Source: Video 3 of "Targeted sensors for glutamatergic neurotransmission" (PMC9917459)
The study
The authors fuse the fluorescent glutamate sensor iGluSnFR to AMPA receptor auxiliary proteins (Stargazin/γ-2 or γ-8) to direct it to postsynaptic sites, and compare these versions with the original, untargeted iGluSnFR in cultured rodent hippocampal neurons.

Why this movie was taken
It is the untargeted iGluSnFR recording, to be compared with a similar movie of a targeted sensor. A mouse hippocampal neuron grown alone on an astrocyte microisland, so that it synapses onto itself (autaptic), expresses iGluSnFR from an AAV with a synapsin promoter. The sensor sits on the cell surface and brightens when it binds glutamate. The neuron is patch-clamped and stimulated with brief depolarisations that trigger action potentials; the methods describe trains of five at 5 Hz. Single greyscale panel, widefield epifluorescence. Analysed movies were taken at 25 frames per second; the playback rate, the calcium concentration and the stimulus times in this clip are not stated. About half of the file's frames are repeats. No clock is printed. Scale bar 10 µm.

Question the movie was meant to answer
Does the sensor's fluorescence change during stimulation, and if so when, where and over how large an area?

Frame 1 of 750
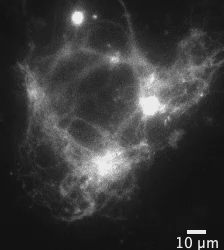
A single hippocampal neuron has spread its dendrites and axon over a small island of astrocytes, and with no other partner its axon synapses back onto its own dendrites. When it fires, calcium enters its boutons, vesicles release glutamate, and AMPA receptors on the same cell open; diffusion and astrocyte transporters then clear the transmitter, in other preparations within milliseconds. iGluSnFR covers the neuron's surface, facing outward, and brightens when it binds glutamate. Because it is untargeted, it can sense glutamate that spills beyond the synaptic cleft as well as glutamate at synapses. The experiment asks whether evoked spikes raise this signal, and how far the rise extends.

Here the sensor outlines a mesh of fine, overlapping neurites around darker gaps, where unlabelled astrocytes probably lie. This brightness mostly reports how much sensor-bearing membrane is stacked in the light path, so the hazy bright areas are not evidence of glutamate release. The saturated body, about 10 µm across, where processes converge may be the soma, though a rounded clump of cell material is possible; clipped there, it could not show a further rise. The neuron is probably at rest, but one frame gives only a baseline and cannot exclude ongoing release.

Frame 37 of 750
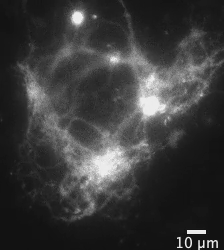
The neuron has probably begun to fire repeatedly, releasing glutamate from boutons across much of its own arbor. iGluSnFR is steady until frame 23, then brightens at frame 25 in every part of the arbor at once: along the upper arc by about 40% of its resting level, and beside the saturated body, along the left-hand band and in the lower arbor by about 20%. It falls to less than a quarter of that rise by 29, then rises again at 31 and at 35, and is fading at 37. The isolated patch outside the mesh brightens only slightly, which argues against a lamp fluctuation.

A simultaneous rise everywhere fits an action potential invading the whole axon and opening calcium channels at many boutons, rather than one synapse releasing spontaneously. Three rises about 5 frames apart look like three spikes of one train; if this is the 5 Hz train in the methods, one frame of the file lasts about 0.04 s. The falls between them fit glutamate clearance and unbinding from the sensor. The breadth probably combines many release sites, spillover and out-of-focus light, so it does not measure how far glutamate diffused.

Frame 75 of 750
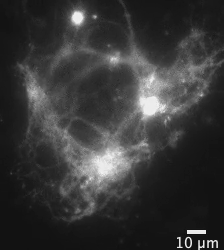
The neuron probably fires twice more, completing a train of five spikes, and then falls quiet. iGluSnFR rises again across the arbor at frames 41 and 45, close to the same 5-frame spacing, and then decays. It loses about half of the last rise within 2 frames, most of the rest by about 60, and is flat to 75.

On the timing that makes these 5 Hz spikes, half is lost within about 0.08 s, with a slower tail of roughly 0.2 s. Glutamate diffusing away, uptake by astrocytes and unbinding from the sensor would together produce this. In brain slices iGluSnFR signals decay over about 20 to 100 ms or more, although transporter currents decay far faster, partly because the sensor itself binds glutamate and delays uptake (PMC7255799); the tail therefore need not mean that free glutamate lingers. The small remaining drop below the starting level is probably bleaching. The mesh that stays visible is resting fluorescence, marking where sensor-bearing membrane lies.

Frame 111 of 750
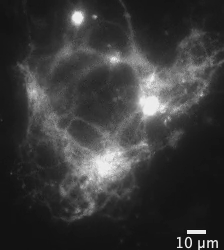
The neuron rests until frame 97, then has probably fired again, releasing glutamate across its whole arbor. iGluSnFR rises at frames 99, 103 and 109 in the neurites beside the saturated body, along the upper arc, in the dense lower arbor and along the left-hand band, falling partway back between rises. Each rise is many times larger than the resting flicker, and the isolated patch changes only slightly.

The 5-frame spacing matches the first train, so three more spikes of a second train are the likeliest cause. It begins about 74 frames after the first did, or about 3 s if the spikes come at 5 Hz. Such a regular restart suits an imposed stimulus better than spontaneous firing. The neurites keep their arrangement, so movement does not explain the change. The upper arc shows the largest rise relative to its resting signal, so the response is not simply greatest where membrane is most densely stacked.

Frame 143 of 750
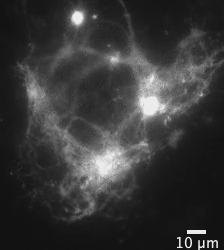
The neuron probably completes its second train here and then returns to rest. iGluSnFR rises again across the arbor at frame 113 and at about 118, making five rises in this train, and then decays. The neurites beside the saturated body, the lower arbor and the left-hand band are all close to their resting level by about 135.

The five rises and the shape of the decay repeat the first train, so glutamate release and clearance are behaving in much the same way as before. The signal returns almost to its level before the train, leaving no sign that glutamate builds up from one train to the next. A lamp or focus change would not produce five evenly spaced peaks. The fine neurites keep their layout and no single spot flares after the last spike, although release from one bouton could be lost in the widefield haze.

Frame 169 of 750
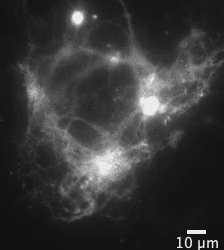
The neuron shows no sustained, synchronous glutamate release over this interval. The iGluSnFR signal in the dense lower arbor, the neurites beside the saturated body and the left-hand band varies only within the flicker, and ends close to where it was at frame 143. The neurites around the darker gaps keep their layout, and no single spot flares and fades as a strong local release would.

The steady level suggests that glutamate around this arbor is not building up, probably because little is released and astrocyte transporters remove it. It also means that bleaching over this stretch is slight, so bleaching alone would struggle to mimic the faster rise near frame 25. This flat stretch makes a useful baseline for judging later responses. It does not prove that the neuron is silent: a few boutons releasing single vesicles could be lost in the widefield haze from overlapping membrane.

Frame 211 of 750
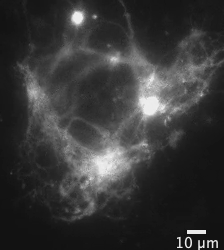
The neuron has probably fired a third train of five spikes, releasing glutamate across its arbor each time. iGluSnFR rises near frames 173, 177, 183, 187 and 193 together around the saturated body, along the upper arc, in the arbor beyond the body, in the lower arbor and along the left-hand band. It falls between rises and nears baseline by about 207. The isolated patch outside the mesh changes little, which argues against a lamp change.

The start again comes about 74 frames after the previous one, so the trains repeat on a fixed schedule, as an imposed stimulus would. Fast rises and slower falls fit near-synchronous release at many boutons, followed by clearance and unbinding. Most of the response is diffuse, as expected if untargeted sensor detects spillover, although some patches a few micrometres across in the lower loops and at the upper-arc junction brighten most. Widefield haze would also blur single synapses. The lower arbor now responds about a third less than in the first train, while the neurites beside the body respond nearly as before.

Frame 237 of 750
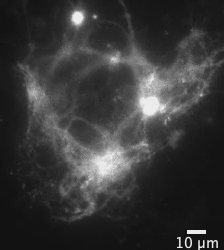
The neuron is probably between trains, with no synchronous glutamate release in this interval. iGluSnFR stays at its resting level in the dense lower arbor, in the neurites around the saturated body and along the left-hand band, and no single spot flares.

The plateau suggests that the glutamate behind the last train has been cleared, leaving no build-up. It also makes a lasting lamp or focus shift a poor explanation for that response. The gap fits the spacing of the first three trains, which predicts another near frame 247. If spikes within a train come at 5 Hz, the trains recur about every 3 s and the neuron rests for about 2 s between them, which probably gives its boutons time to restock vesicles, though this sensor cannot show that.

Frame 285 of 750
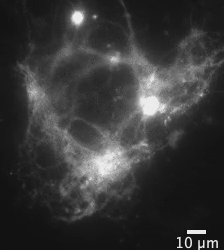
The neuron has probably fired a fourth train, releasing glutamate from many boutons with each spike. iGluSnFR rises near frames 247, 251, 257, 261 and 266 around the saturated body, along the upper arc, in the arbor beyond the body, in the dense lower arbor and along the left-hand band. It decays after the fifth rise and is near its earlier level by about 281. The isolated patch outside the mesh changes little, which again argues against a lamp fluctuation.

The train starts when the earlier spacing predicted, strengthening the case for regular stimulation. Between spikes, in the arbor beyond the body, the signal falls to about a quarter of its peak rise or less, so much of the glutamate has been cleared and unbound before the next spike about 0.2 s later, if this is 5 Hz. The response is broad and mostly without discrete spots, but widefield haze prevents reading its extent as spillover distance.

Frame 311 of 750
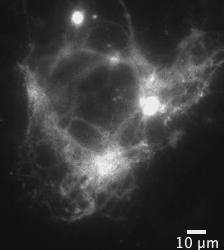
The neuron is probably between trains, with no synchronous glutamate release evident here. iGluSnFR stays close to its frame 285 level in the neurites around the saturated body, along the left-hand band and in the dense lower arbor. No group of neurites brightens together and no single spot flares. The grain near frame 302 covers cell and background alike, so it comes from the image and not from glutamate.

The flat level suggests that glutamate from the fourth train has been cleared, probably by diffusion and astrocyte uptake, and that little is being released between trains. The sensor's return to much the same level each time argues against glutamate building up in the arbor. The quiet also fits the earlier spacing, which would place the next train near frame 320. Single-vesicle release at a few boutons could still be hidden in the widefield haze.

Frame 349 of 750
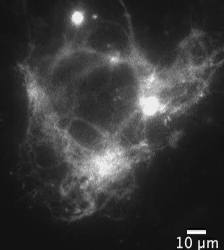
The neuron has probably fired a fifth train, releasing glutamate from many boutons at each of five spikes. iGluSnFR rises near frames 319, 325, 329, 335 and 339 in the neurites around the saturated body, along the upper arc, in the arbor beyond the body, in the dense lower arbor and along the left-hand band. It falls between rises and has lost most of the last one by 349. The isolated patch outside the mesh changes little, so a lamp change is again unlikely.

The neurites beside the body and along the upper arc respond nearly as strongly as in the first train, averaged over the train, whereas the lower arbor reaches only about two thirds of its first response. Release may therefore be weakening in part of the arbor, or the sensor there may respond less. Similar resting levels before each of these five trains give no sign of glutamate building up.

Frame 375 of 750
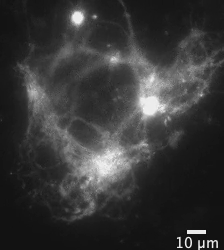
The neuron is probably at rest between trains, with no synchronous glutamate release evident. iGluSnFR loses its last few percent of response in the neurites around the saturated body and along the upper arc by about frame 361, then holds its resting level there, in the dense lower arbor and along the left-hand band. The slightly softer look of the fine neurites by frame 375 comes without any broad brightening, so I read it as image smoothing and not as glutamate.

Only this brief tail follows the fifth train, so glutamate does not linger for long in the arbor. This fits clearance by diffusion and astrocyte uptake, with the sensor back in its largely unbound state. The pause probably also gives boutons time to restock vesicles, which this sensor cannot show. If the rhythm continues, the next train should begin near frame 393.

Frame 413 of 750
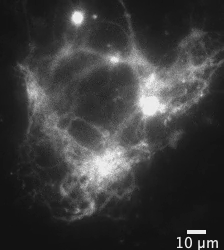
The neuron has probably fired a sixth train at the predicted time, releasing glutamate across its arbor with each of five spikes. iGluSnFR rises near frames 393, 399, 403, 409 and 413 in the neurites around the saturated body, along the upper arc, in the arbor beyond the body, in the dense lower arbor and, less strongly, along the left-hand band. The isolated patch outside the mesh changes little, so a lamp change is unlikely.

The dips between rises suggest separate releases, with diffusion, uptake and sensor unbinding removing much of each signal before the next spike. All parts of the arbor brighten together at the first rise, as expected when one spike invades the whole axon faster than these frames can resolve. The lower arbor now gives little more than half of its first-train response, while the upper arc still gives most of its own.

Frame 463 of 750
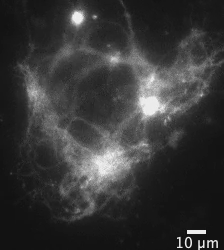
The neuron has probably stopped releasing glutamate after the fifth spike of this train, and its arbor returns to rest. About half of the iGluSnFR rise seen at frame 413 is lost by 415, and most by 421, around the saturated body, in the arbor beyond it, in the dense lower arbor and along the left-hand band. The remainder fades by about 430, and the level then holds within the flicker to 463.

If the spikes come at 5 Hz, half of the signal went within about 0.08 s and nearly all within about 0.7 s, which fits glutamate diffusing away, being taken up by astrocytes and unbinding from the sensor. The fall happens together in widely separated neurites, as the rises do. The steady level afterwards gives no sign of release continuing or of glutamate accumulating, although single-bouton events could still be hidden. The rhythm would put the next train near frame 467.

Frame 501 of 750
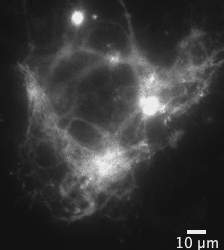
The neuron has probably fired a seventh train, releasing glutamate from boutons across its arbor when the rhythm predicted. iGluSnFR rises near frames 467, 471, 477, 481 and 487 around the saturated body, along the upper arc, in the arbor beyond the body, in the dense lower arbor and along the left-hand band. It decays after the fifth and is near baseline by 501. The faint patch outside the mesh changes little, so a lamp change is again unlikely.

The repeated responses suggest that boutons keep enough releasable vesicles between trains. Averaged over each train, the neurites beside the body respond as strongly as at the start, so release there does not run down. The lower arbor and left-hand band stay at roughly 60 to 70% of their first response, although their resting signal has hardly changed, which makes simple bleaching a poor explanation.

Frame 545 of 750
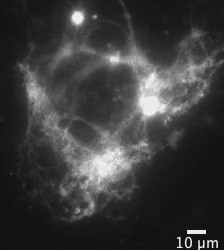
The neuron rests until frame 539, then has probably begun an eighth train, releasing glutamate from boutons in widely separated parts of its arbor. iGluSnFR rises at frame 541 and again, more brightly, at 545 in the neurites around the saturated body, at the bright junction on the upper arc, in the arbor beyond the body, in the dense lower arbor and along the left-hand band. The faint patch outside the mesh changes little, so a lamp change is again unlikely.

The train starts on schedule, about 74 frames after the last, and the first rise appears in all these regions between one examined frame and the next, 2 frames later. That is under 0.1 s if the spikes come at 5 Hz, as expected when one spike invades the whole axon. The gaps between neurites brighten only weakly. Much of that is probably haze from nearby neurites, and astrocytes there probably carry no sensor, so this does not show that glutamate stayed out of them.

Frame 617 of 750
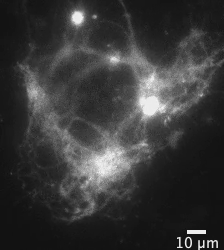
The neuron probably completes its train after frame 545, rests, and then starts another at the end of this interval. iGluSnFR rises again near frames 551, 555 and 561 around the saturated body, at the bright junction on the upper arc, in the arbor beyond the body and in the dense lower arbor, making five rises in this train. It then decays to near baseline by about 580 and holds within the flicker to 613. At 615 the same neurites brighten together again, and the rise is already fading at 617. The grain across the background near 605 and 617 does not report glutamate.

Five rises spread over about 20 frames match a five-spike, 5 Hz train if the file runs at about 25 frames per second. The decay again fits diffusion, astrocyte uptake and sensor unbinding. The new rise comes about 74 frames after frame 541, so it is probably the first spike of the ninth train.

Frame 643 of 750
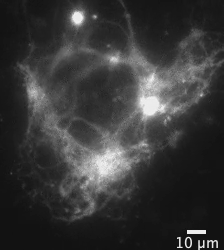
The neuron probably fires the remaining four spikes of its ninth train, releasing glutamate across its arbor each time. iGluSnFR rises near frames 619, 625, 629 and 633 in the neurites above and beside the saturated body, along the upper arc, in the arbor beyond the body and in the dense lower arbor. It then decays, with a small remainder left at 643. The faint patch outside the mesh changes little, so a lamp change is a weaker explanation.

The train has the same length and spacing as the earlier ones. Nine evenly timed trains suggest that the recording stimulus, rather than the neuron's own activity, sets the pace. Averaged over the train, the neurites beside the body respond about as strongly as in the first train, while the left-hand band and lower arbor respond at a little under two thirds of theirs. The loss is therefore local, and could reflect weaker release there or a less responsive sensor.

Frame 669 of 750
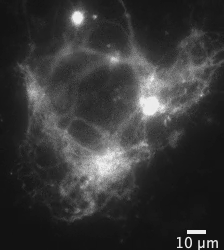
The neuron is probably at rest between trains, with no synchronous glutamate release evident after its fifth spike near frame 633. iGluSnFR loses a last small remainder by about frame 653, then varies only within the flicker in the neurites around the saturated body, the arbor beyond it, the dense lower arbor and the left-hand band. No group of neurites brightens together and no single spot flares.

The quiet shows that firing stops cleanly at the end of each train, with no after-discharge of spikes feeding back through the neuron's synapses onto itself. The flat level also suggests that diffusion and astrocyte uptake have cleared the response within about 20 frames of the last spike, or about 0.8 s if the spikes come at 5 Hz. The rhythm predicts another train near frame 688.

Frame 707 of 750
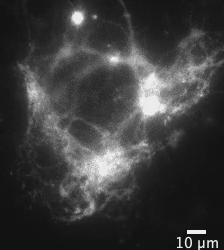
The neuron rests until frame 685, then has probably fired a tenth train, releasing glutamate across its arbor with each spike. iGluSnFR rises near frames 687, 693, 697, 703 and 707 in the neurites above the saturated body, along the upper arc, in the arbor beyond the body, in the dense lower arbor and, less strongly, along the left-hand band. The faint patch outside the mesh changes little, so a lamp change is again unlikely.

The fifth rise, at 707, is the brightest moment recorded in the neurites above the body. They respond at least as strongly over this train as over the first, so their boutons still have releasable vesicles and the sensor there still responds. Membrane is densely stacked beside the body and part of it is clipped, so its brightness does not mark the greatest release. The lower arbor and left-hand band remain weaker than in the first train.

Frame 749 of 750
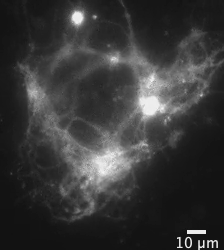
The neuron has probably stopped releasing glutamate after the last spike of its tenth train, and its arbor returns to rest. By frame 714 iGluSnFR has lost most of the rise in the neurites above the saturated body, in the arbor beyond it, at the bright junction on the upper arc and in the dense lower arbor. A little more fades by about 725, and the level then holds within the flicker to 749.

If the spikes come at 5 Hz, most of the fall took about 0.3 s, which fits diffusion, astrocyte uptake and sensor unbinding.

Across the clip, ten trains of five rises recur about every 74 frames and span much of the arbor, without visible build-up of glutamate. The response in the left-hand and lower arbor falls by about a third to nearly a half, mostly over the first six trains, while that above and beyond the body is kept. Untargeted sensor and widefield haze leave the true spread of glutamate, and the share from spillover, unresolved.

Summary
A single hippocampal neuron synapses onto itself over an astrocyte microisland. Its spikes open bouton calcium channels and release glutamate, which surface iGluSnFR senses until diffusion and, probably, astrocyte uptake clear it.

The movie shows ten trains of release, beginning near frames 24, 98, 172, 246, 318, 392, 466, 540, 614 and 686, about 74 frames apart. Each contains five brief rises about 5 frames apart, probably one per spike. If these are 5 Hz trains, the file runs at about 25 frames per second and trains recur about every 3 s. Between rises, in the arbor beyond the saturated body, the signal falls to roughly 15 to 30% of the train's highest rise. After the fifth rise, in much of the arbor, about half is lost within 2 frames and nearly all within about 16 (about 0.6 s). Resting fluorescence changes by only about 1 to 3%, and the neurites keep their layout.

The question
Yes, fluorescence changes, and its timing is clear: ten evenly spaced trains of five rises. Without stimulus marks, the link to stimulation is inferred from this regularity and its match to the methods. iGluSnFR brightens together around the saturated body, along the upper arc, in the arbor beyond the body, in the lower arbor and along the left-hand band. Peaks reach about 30 to 40% of resting fluorescence along the upper arc and are lower elsewhere. The response spans roughly 105 µm in each direction, most of the visible arbor, and covers about 2,700 to 6,400 µm² depending on how faint a rise is counted. Haze enlarges these figures, so they are not distances diffused by glutamate.

The movie therefore answers when clearly, and where and how large only partly. The targeted-sensor recording (Video 4) shows a similar protocol of ten repeated trains with a more punctate response, as targeting would predict, but it is a different cell with a different background.

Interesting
1. Response declines in part of the arbor only. Averaged over each train, the lower arbor falls to a little over half of its first response and the left-hand band to about two thirds, mostly over the first six trains, while the neurites above and beyond the body keep theirs. Local resting fluorescence, sharpness and position barely change. Boutons there may depress more: repetitive stimulation at 0.1 to 5 Hz depresses release at several central synapses, including hippocampal ones (PMC13657630). Sensor near active release sites may instead lose responsiveness: photobleaching rapidly suppressed evoked iGluSnFR responses in hippocampal cultures (PMC9129874). I am fairly sure of the decline, not of its cause. Test with longer pauses, dimmer light, simultaneous autaptic currents and added glutamate.

2. Glutamate signal drops between spikes and does not build up across trains, so clearance and sensor unbinding nearly keep pace. The decay does not time free glutamate, because the sensor itself binds glutamate and slows uptake (PMC7255799). I am fairly sure of the drops, not of their cause. Test by partly blocking transporters with TBOA: slower decay and build-up would implicate uptake.

3. Response is uneven in space. The upper arc brightens most for its resting level, and small patches 3 to 4 µm across in the lower loops stand out, while the faint outlying patch changes by only about 2%. The thin process leaving the island does respond, by about 10%. Boutons may cluster locally, or the unresponsive patch may lack nearby synapses or healthy surface sensor. I have moderate confidence in the pattern and low confidence in the cause. Test with synaptic staining and added glutamate.

